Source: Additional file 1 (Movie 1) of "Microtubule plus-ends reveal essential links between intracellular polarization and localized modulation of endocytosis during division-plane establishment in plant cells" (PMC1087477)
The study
The authors use tobacco BY-2 suspension cells stably transformed with fluorescent microtubule markers, and live confocal time-lapse imaging, to study how microtubules behave in interphase and through division, and what part they play in setting the plane of cell division.

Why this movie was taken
It is part of the basic description of microtubule behaviour in cells that are not dividing, made before the authors turn to dividing cells. It shows the cortex (the layer just under the cell surface) of an interphase cell with no drug treatment mentioned. The cell expresses GFP-AtEB1 (green), an Arabidopsis EB1 fusion protein used to label the growing plus ends of microtubules. There is a single panel and a single colour. The movie has 75 frames covering 4 min of real time, so about 3.2 s per frame (calculated), and is sped up 80 times. No clock or scale bar is visible in the frames supplied.

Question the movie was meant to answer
How do the labelled microtubule ends at the cell cortex behave over time, including the directions and paths they take and what happens when they come near one another?

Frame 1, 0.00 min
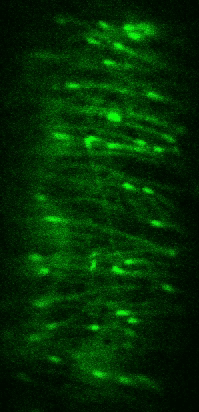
This is the cortex of a tobacco BY-2 cell in interphase, where microtubules lie against the inner face of the plasma membrane. Plant cells have no centrosome, so from other work we know that these microtubules start at dispersed sites, often on existing microtubules, and become ordered through growth, shrinkage and encounters with one another. Their arrangement helps guide cellulose deposition and hence the direction of cell expansion. EB1 binds preferentially to recently added, GTP-like tubulin at a growing end and falls off as that lattice matures, so each GFP-AtEB1 comet marks a microtubule that is elongating; pausing or shrinking ends largely drop out of view. Following the comets will show which way ends grow and what they do on meeting.

The cell already has an ordered, active array: dozens of comets are scattered over the cortex, most elongated across the cell's apparent long axis. Fainter lines run parallel to them, probably weak AtEB1 binding along microtubule walls, and several comets sit on such lines, so growth may follow existing tracks. Order is incomplete, since one short streak in the lower half lies almost perpendicular to its neighbours and a hooked signal higher up may be a bending end or two ends overlapping. Growth direction cannot be settled from one frame.

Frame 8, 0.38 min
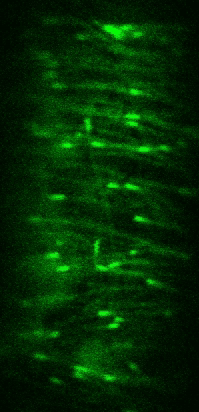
The cortical microtubules are growing at steady rates in both directions across the cell, so this aligned array has mixed polarity. Neighbouring GFP-AtEB1 comets run toward opposite sides, while two ends in mid-cell advance one behind the other with nearly constant spacing, as expected if both follow the same bundle.

Meetings do not simply stop growth. On the long line in the upper half, two ends approach head-on and fuse into one bright spot at about 0.22 min. One emerges and grows on, and the other shows as a shoulder on the far side at 0.32 min, so they probably slid past on adjacent microtubules. That second end then reaches another oncoming comet, already in view beyond the meeting point since about 0.16 min; by 0.38 min only one spot remains there, outcome undecided. The round signal above them separates into two comets travelling the same way on neighbouring paths.

The earlier hook was two ends overlapping, not one bending: one continues across the cell and dims, the other grows along the long axis, over transverse tracks. The perpendicular streak lower down heads the same way, so crossing a transverse microtubule does not necessarily stop or redirect growth.

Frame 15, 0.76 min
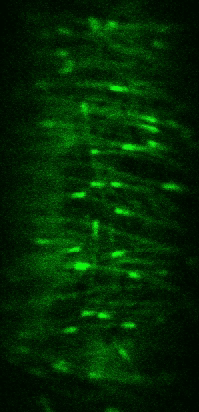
Meeting another microtubule can cost an end its comet. On the long line in the upper half, the end that reached a second oncoming comet at 0.38 min does not reappear beyond it, while that oncoming comet grows on alone. Farther along the same line, two ends converge head-on, fade at about 0.70 min, and no pair emerges. The lost ends have probably paused or begun to shrink, though leaving the focal plane would look similar. In the lower half, an end meets the leader of an oncoming pair and they overlap as one bright spot, outcome undecided; the trailing end dwindles and vanishes before reaching them, so comets can also be lost without a visible head-on meeting.

Elsewhere, oppositely growing ends pass on neighbouring tracks near the lower end, and the mid-cell pair still advances in file. The lower perpendicular end crosses transverse tracks about as fast as its neighbours grow, trailing a faint, straight microtubule. The upper one slows and dims at a transverse line, so crossing may sometimes hinder growth.

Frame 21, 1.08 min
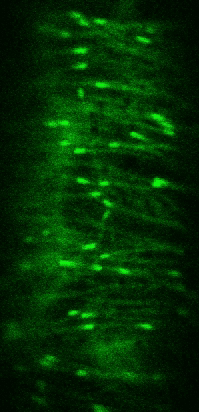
Head-on meetings again prove survivable: the two ends that overlapped in the lower half have separated, each keeping its comet and continuing its own way. AtEB1 therefore still finds fresh growing lattice at both tips, so they probably passed side by side. In mid-cell, an end growing the opposite way passes the file of two on a neighbouring track without stopping, although the file's trailing comet dims.

The upper perpendicular end, dim until about 0.97 min, has brightened and moved on, so the transverse line delayed growth at most temporarily. The lower one runs straight until about 1.0 min, then veers and weakens as it nears a transverse track carrying another end. Its tip may be starting to turn, or a loosely anchored segment may be swinging. On the upper long line, one end diverges at a shallow angle, probably leaving the bundle or extending a branch. Near the lower end, an oblique comet vanishes without a visible collision, consistent with pausing, shrinkage or leaving focus.

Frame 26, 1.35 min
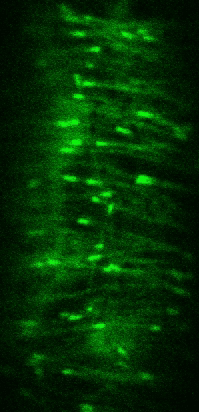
The lower longitudinal microtubule has a mobile growing tip. Its comet swings to one side until about 1.19 min, with the faint trailing shaft shifting too, then sweeps back across to the other side, gaining little ground lengthwise. This favours a loosely anchored segment over the committed turn I considered earlier. Cytoplasmic movement probably swings it, and AtEB1 stays at the tip, so growth likely continues. Such sweeping could bring the tip into contact with several transverse tracks.

New transverse comets appear beside both longitudinal microtubules, just behind the upper tip from about 1.19 min and along the lower one's flank at about 1.24 min. Branch nucleation on the shafts would explain this, though existing ends may have resumed growth or entered focus. The upper tip now abuts a transverse comet, outcome undecided.

Next to the swinging tip, and again higher up, oppositely growing ends pass on neighbouring tracks and keep their comets. Below mid-cell, two more converge and overlap. The brightest spot, probably several bundled ends, advances about as fast as single comets.

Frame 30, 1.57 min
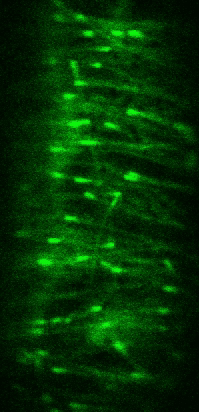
Both longitudinal microtubules are still elongating, and both are now in contact with transverse ends. The upper one grows past the comet it abutted, which keeps advancing toward the longitudinal shaft, a faint line trailing behind it. That comet therefore looks like an end arriving from elsewhere rather than a branch off this shaft. The lower tip has stopped sweeping widely and resumed lengthwise growth, its shaft leaning behind it, until it meets a transverse end growing in from the side. From about 1.51 min the transverse comet dims where they touch, perhaps slowed by the contact, but overlap makes this uncertain.

Below mid-cell, the two overlapped ends begin to draw apart with both comets intact, again probably side-by-side passage. On a track above mid-cell, another head-on pair merges, outcome undecided. A comet appears below mid-cell at about 1.46 min and moves off at once, so an end has newly started growing, resumed growth or entered focus.

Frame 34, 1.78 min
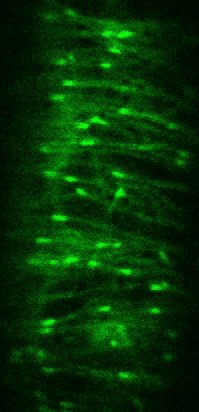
Contact with transverse microtubules now leads to different outcomes for the two longitudinal ends. The lower tip stalls: from 1.57 to 1.78 min it gains almost no ground while transverse ends nearby keep advancing. It has merged with the transverse end into one compact spot, which broadens slightly at the end. The persistent AtEB1 argues against sustained shrinkage of both ends, but which tip carries it is unclear. The upper tip dims and has nearly vanished by 1.78 min close to another transverse comet, so it has probably paused, begun to shrink or left focus. The transverse end it passed earlier crosses its shaft and keeps its comet.

Below mid-cell, the two overlapped ends are now clearly apart, both still growing. Just above them, one spot resolves into two oppositely moving comets, again suggesting side-by-side passage. The merged pair above mid-cell has not separated. The broad spot I read as bundled ends shows two lobes, then narrows to one comet by 1.68 min, so one end probably stopped growing.

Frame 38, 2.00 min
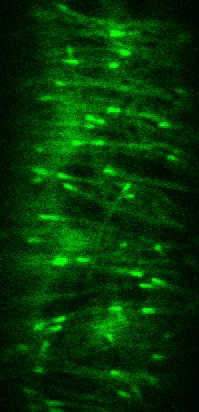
Both longitudinal microtubules get past their transverse encounters, so the stalls I described were pauses, not endings. The lower tip's compact spot splits from about 1.84 min into a forked pair. By 2.00 min one comet continues lengthwise at the end of a long, slightly curved shaft, while the other moves off transversely, so both ends survived contact. The upper tip, nearly lost at 1.78 min, brightens and extends beyond the transverse comet beside it.

Above mid-cell, the long-merged head-on pair finally separates into two comets growing apart, again probably by side-by-side passage. Not every end persists: of the two that parted below mid-cell, one loses its comet by 1.95 min close to the lower longitudinal shaft. It may have stopped on reaching that microtubule, though spontaneous pausing or shrinkage would look the same. On the bright track just below, two oppositely growing ends merge into one spot, outcome undecided.

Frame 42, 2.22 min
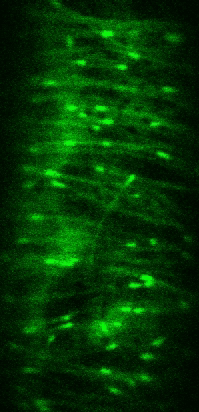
Head-on meetings keep ending in passage. On the bright track below mid-cell, the merged spot stretches into two lobes from about 2.11 min and its ends draw apart, both still carrying AtEB1, so the microtubules probably slid past side by side. The one growing back along the track then touches a third, oncoming end by 2.22 min. Nearby, same-direction ends are running into an opposing end, forming a curved signal: at least two overlapping tips, not a bent microtubule. Its outcome is undecided, and just below, another pair is about to meet.

Both longitudinal tips have left their transverse neighbours behind and keep growing lengthwise; the lower one's shaft has straightened, perhaps because its growing part is now better anchored.

Growth also varies without an obvious collision: of two adjacent ends heading the same way near the lower end, one dims and is overtaken. Within a diffuse patch beside them, a transverse comet appears at about 2.11 min while another end creeps roughly lengthwise. The new comet could reflect nucleation, resumed growth or entry into focus.

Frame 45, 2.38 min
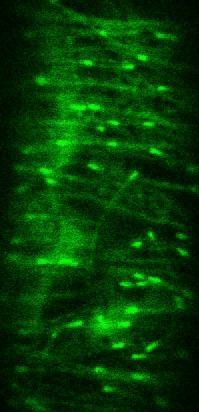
Ends that meet still mostly keep growing. The curved signal in the lower half resolves into separate, AtEB1-bearing tips: by 2.38 min the opposing end has emerged on the far side and three same-direction ends continue, one more than could be told apart before. It was probably hidden in the overlap, though an end newly started there would look the same. This again fits side-by-side passage. On the bright track below mid-cell, the end that touched a third tip fuses with it by 2.27 min and the spot is only now lengthening. The pair below them has met and remains one spot.

The longitudinal microtubules do less well. The upper tip stalls, fades from 2.32 min and is almost gone by 2.38 min, with no clear new collision; it has probably paused, begun shrinking or left focus. The lower tip slows and dims beside a transverse track, its shaft bowed again, so my suggestion of firmer anchorage is weakened.

In the diffuse patch, the lengthwise end creeps on while the transverse one grows steadily away. Nearby, another oblique end advances slowly, exposing a faint shaft, and the overtaken end loses its comet.

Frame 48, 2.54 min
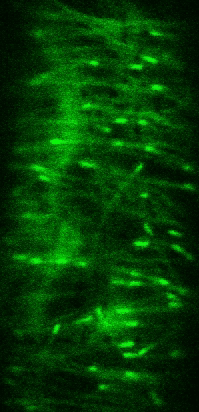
The lower longitudinal microtubule is still elongating: its tip advances past the transverse track, so the slowing at 2.38 min was temporary. Two shorter steep ends below it, one trailing a faint shaft near the lower flank, also grow lengthwise. The array therefore keeps producing off-axis growth.

Head-on outcomes differ again. On the bright track below mid-cell, the fused spot splits by 2.43 min into ends growing apart, while a fresh end approaches their neighbour. The merged spot above the diffuse patch releases just one dimmer comet, so its partner probably paused, began shrinking or left focus. On the upper array, two ends merge at 2.43 min and only one weak spot remains.

Near the lower end, an oblique tip closes on a transverse end at roughly 30° until they touch. In other plant cells, contacts below about 40° tend to turn the growing end alongside its neighbour into a bundle (PMC4715342), but the outcome here is open. Behind the longitudinal tip, the transverse end that forked away from it at 2.00 min had almost lost its comet by 2.38 min; it brightens again from 2.43 min and keeps creeping the same way. A faded comet can therefore mark a slowed end that later recovers.

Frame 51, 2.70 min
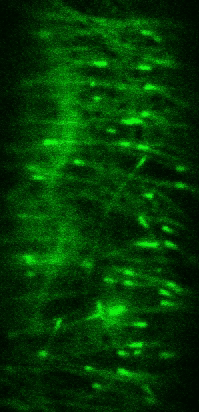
Shallow-angle contact seems to have brought one microtubule into line with another. Near the lower end, the oblique tip swings nearly parallel and by 2.70 min follows the transverse end in file, both keeping AtEB1. This fits bundling, although the trailing comet is now smaller. A steeper encounter is beginning beside the diffuse patch, where the other oblique end grows until it abuts the barely moving lengthwise one in a fork. Within the patch, a transverse comet broadens and brightens, perhaps because several ends overlap.

The lower longitudinal tip grows on toward the next transverse track. Near the lower flank, the short steep end also advances, and a comet appears from 2.59 min near the rear of its faint shaft, shifting slightly away. Branch nucleation is possible, as is an independent end crossing there.

On the bright track below mid-cell, the fresh end and its neighbour fuse, while another comet fades into the background. A second head-on pair merges in the upper half; both outcomes are open.

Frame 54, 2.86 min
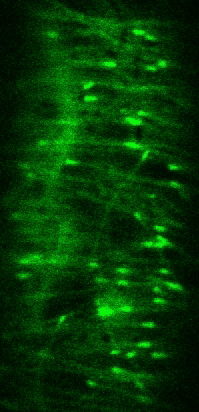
Growth in the diffuse patch is sorting itself into the transverse direction. The broad AtEB1 signal joins the oblique tip at 2.76 min and by 2.86 min has become a compact bright spot plus a separate comet moving away, so it probably did contain several overlapping ends. The lengthwise arm of the fork dwindles meanwhile; that end has probably paused, begun shrinking or left focus.

The lower longitudinal tip keeps elongating and almost reaches the next transverse track, where two ends have just met head-on and merged. On the bright track below mid-cell, the fused signal lengthens by 2.86 min as its two ends begin to draw apart, both still carrying AtEB1, again as expected for side-by-side passage.

Near the lower end, the aligned pair still advances in file and the trailing comet has recovered, supporting bundling. The comet behind the short steep shaft fades almost in place, so any branch there failed to sustain growth. In the upper half, two small comets strengthen as they advance, perhaps recently started or resumed ends, while one on a nearby track disappears.

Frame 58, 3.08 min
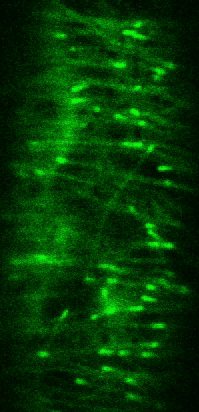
The diffuse patch now sends growth out in several directions, so my reading that it was sorting itself into the transverse direction was premature. As one AtEB1 comet moves off transversely, an oblique end stretches from the bright spot and separates from it by 3.08 min. The weak lengthwise end beside it strengthens from 2.97 min and advances, probably after a pause. A cluster of nucleation sites could explain this, but so could a crossing of several microtubules, and AtEB1 alone cannot tell them apart.

Behind the short steep shaft, the comet I called a failed branch brightens again from 3.03 min in nearly the same place. Growth there may have restarted, or a new end begun.

The lower longitudinal tip keeps elongating and reaches the transverse track, where the merged signal is only now lengthening. Higher up, another merged spot separates into oppositely moving comets, again favouring side-by-side passage. Above the patch, two oncoming ends have just overlapped, outcome undecided.

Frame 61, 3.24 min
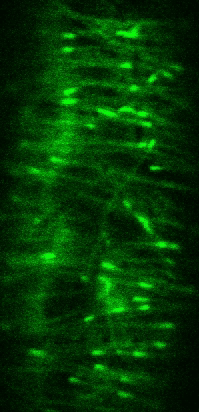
Off-axis growth ends in different ways. The short steep microtubule near the lower flank loses its comet by 3.19 min and its faint shaft then disappears too, so it has probably switched to shrinkage. The comet behind its base moves steadily away transversely, consistent with an independent end. In mid-cell, by contrast, several oblique ends advance in file, apparently along a shared track.

The lower longitudinal tip slows at the transverse track. The merged signal there yields one comet, now touching the tip; its partner fades. In the diffuse patch, the lengthwise end grows into a transverse one, making a hooked overlap, and a faint shaft now seems to extend back through the patch. That end probably crosses it rather than starting there, weakening my nucleation idea.

In the upper half, two merged signals separate with AtEB1 on both resulting tips, again favouring passage. Just beside one of them, another head-on pair has merged, outcome undecided.

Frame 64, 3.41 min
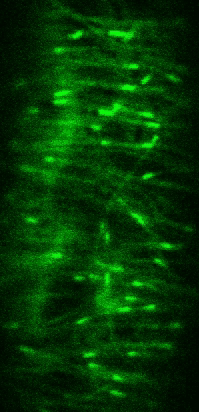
The lower longitudinal microtubule crosses the transverse track and keeps growing, so the slowing at 3.24 min was another temporary delay. Its tip overlaps the transverse end at 3.30 min, then emerges beyond it by 3.41 min, while that end keeps its AtEB1 just behind the tip. Farther back, two lengthwise comets strengthen from 3.30 min along or close to the same shaft and creep toward the leading tip. They may be ends using it as a guide, which would build a longitudinal bundle, though a chance neighbouring path is possible.

In the diffuse patch, the hook resolves: the transverse end moves away and the lengthwise end grows on. This again points to crossing microtubules rather than a single nucleation site.

In the upper half, an end growing toward the merged signal reaches it by 3.41 min, outcome undecided. A weak comet appears at 3.35 min on the track just crossed, newly nucleated, resumed or entering focus. Near the lower end, one comet fades without visible contact.

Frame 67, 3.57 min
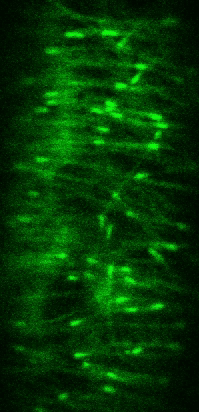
Three growing ends were overlapping in the upper-half cluster, and all of them survive. From 3.46 min it resolves until, at 3.57 min, two ends have emerged in opposite transverse directions and a third remains beside them, all carrying AtEB1. Side-by-side passage again fits better than collision-induced stopping.

Off-axis growth crosses the array too. Near the upper end, an oblique tip that appeared just beyond a transverse track at about 3.03 min comes out on its other side and elongates, exposing its shaft. Farther down, the lower longitudinal tip and the transverse end it crossed, still joined in a hook at 3.41 min, have separated by 3.57 min. The tip keeps growing lengthwise, and a faint oblique line behind the hook matches its long shaft. The mid-cell oblique ends still advance in file, though one has dimmed.

Far behind that tip, the two lengthwise comets now run on separate, roughly parallel paths, so at most one can be following its shaft, which weakens my bundling idea.

Near the lower end, one comet dims as another appears behind it, and a further comet strengthens while advancing; these may be newly started, resumed or refocused ends.

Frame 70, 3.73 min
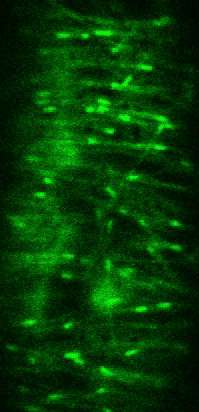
Growing ends in the upper array sort into neighbouring paths instead of stopping one another. The cluster I counted as three ends held at least four: the spot I took for one end splits by 3.62 min into two AtEB1 comets that advance alongside a third, while the fourth grows the opposite way. Near the upper end, one elongated comet divides into two moving apart, again consistent with side-by-side passage.

Steep and oblique growth is meeting transverse ends. The lower longitudinal tip, now near the flank, has grown into two transverse tips and makes a fork with them from about 3.68 min. In the upper array, a steep end moves mostly sideways at a constant tilt, probably because the segment behind it is loosely anchored, and touches a transverse comet by 3.73 min. Below mid-cell, an oblique end has reached a transverse track. All three outcomes are open. Near the lower end, an oblique tip closes on a same-direction end at a shallow angle, as happened before the earlier alignment, so bundling may follow.

The two lengthwise comets farther back advance but dim, probably through slower growth or loss of focus. The diffuse patch brightens without a sharp new comet, so out-of-focus AtEB1 in cytoplasm is a likelier explanation than a burst of nucleation.

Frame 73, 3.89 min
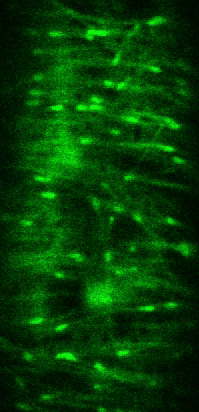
Steep ends meeting transverse microtubules again have different fates. In the fork near the flank, the transverse tips keep advancing, but the lower longitudinal microtubule, which had crossed at least two tracks before, loses its AtEB1 comet by 3.89 min and leaves a faint shaft. It has probably paused or begun to shrink at the contact, although its tip could have turned and joined the neighbouring comets unnoticed. Below mid-cell, the oblique end also fades at its track, from 3.78 min. The steep end in the upper array does better: the transverse comet it met moves away, while its own tip stays bright on the track, its tilt reduced from about 50° to 30°, perhaps starting to align. Near the upper end, the oblique tip elongates toward another transverse track and slows as it approaches, with a long shaft now visible behind it.

Near the lower end, the two ends closing at a shallow angle become one gently curved comet. This fits the expected alignment, but overlap hides whether both still grow.

The lengthwise tips farther back advance slowly; one neighbour dims while another strengthens. In the diffuse patch, the last distinct comet blurs into the haze, so its growth cannot be followed. Near the upper end, two oncoming ends now overlap, outcome undecided.

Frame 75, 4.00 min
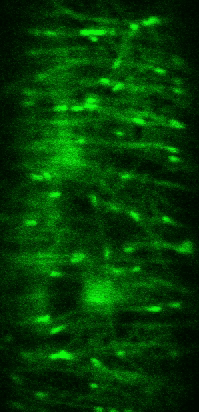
The array keeps its mixed polarity and transverse bias to the end, while individual ends go on starting, slowing and meeting. Near the upper end, the overlapped oncoming pair is sliding apart: the long comet shifts one way and a smaller one the other, both with AtEB1, again as expected for side-by-side passage. In mid-array, two further ends close head-on, with no contact yet.

The upper oblique tip has nearly stalled at its transverse track but keeps its comet, so growth has probably slowed rather than ended. Where its shaft meets the uppermost track, a comet brightens almost in place; it may be branch nucleation, a resumed end or an end crossing there. At the flank, the faint shaft left by the lower longitudinal microtubule is no longer visible, which supports shrinkage.

The two remaining lengthwise tips creep on, while a weak comet between them disappears. Near the lower end, the curved comet still advances, so at least one of the two ends that met at a shallow angle survived. Across the movie, meetings mostly allow continued growth; lost comets may mean pausing, shrinkage or defocus.

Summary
The cortical array of this interphase BY-2 cell stays ordered while its microtubules keep growing and changing. GFP-AtEB1 binds freshly added tubulin, so each comet marks an elongating end; pausing or shrinking ends mostly vanish from view. Most ends lie transverse from 0.00 min, and neighbours grow in opposite directions, so the array has mixed polarity. Among comet tracks lasting about 25 s or more, roughly nine in ten run within 30° of transverse, about two thirds of these toward one side. Head-on ends repeatedly merge and re-emerge (1.08, 2.00, 3.57 min), probably passing side by side, although some comets are lost (0.70, 2.54 min).

A minority grow off-axis. Lengthwise ends cross transverse tracks, sometimes after delays (1.57 to 2.00 and 3.24 to 3.41 min). None of the early ones lasts: the upper one disappears at about 2.4 min, a short steep one loses its comet by 3.19 min, and the long lower one loses its comet by 3.89 min on meeting two transverse tips; in the last two the faint shaft then disappears too. An oblique end falls into line with a transverse one at 2.54 to 2.86 min. At 4.00 min the transverse bias remains.

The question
Growing ends move both ways across the cell, mostly on transverse paths and often in file along faint tracks, with fewer oblique or lengthwise. Meeting another end or microtubule usually does not stop growth: head-on pairs separate with both comets (1.08, 2.00, 2.22, 3.57 min), and steep ends cross, sometimes slowing first (2.00, 3.41 min). Some ends lose their comets (0.70, 2.54, 3.89 min), and shallow contact can align paths (2.54 to 2.86 min). In Arabidopsis too, crossovers far outnumber catastrophes at encounters (PMC4715342).

The movie answers direction and path clearly, but encounters only partly. Overlapping comets hide which end survived and even how many met, most microtubule walls are faint, and lost comets may mean pausing, shrinkage or defocus; one comet that almost faded at 2.38 min recovered.

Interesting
1. The lower longitudinal tip swings sideways from about 1.0 to 1.35 min while keeping AtEB1. Its leading segment may be loosely anchored, letting it probe several tracks; similar swinging of partly detached ends, with easier crossing when cortical attachment is reduced, is reported in Arabidopsis (PMC4715342). The swing is clear; the cause is uncertain. Imaging a wall marker with AtEB1 while slowing cytoplasmic streaming would test this, with checks that the drug spares microtubules.

2. Contact angle may influence outcome: a contact at roughly 30° led to alignment, whereas steeper ends crossed, paused or lost comets. This could help maintain transverse order. Confidence is low, with few cases. Scoring angle and fate in many cells, then reducing MAP65 crosslinkers, would test it.

3. Comets appear beside existing shafts (1.24, 2.59, 4.00 min); one behind a short steep shaft fades and returns nearby (2.86 to 3.03 min). Branch nucleation or regrowth could explain this, but that comet later moved like an independent end. Confidence is low. Gamma-tubulin complex and wall markers, imaged together with AtEB1, would distinguish these from crossing ends.

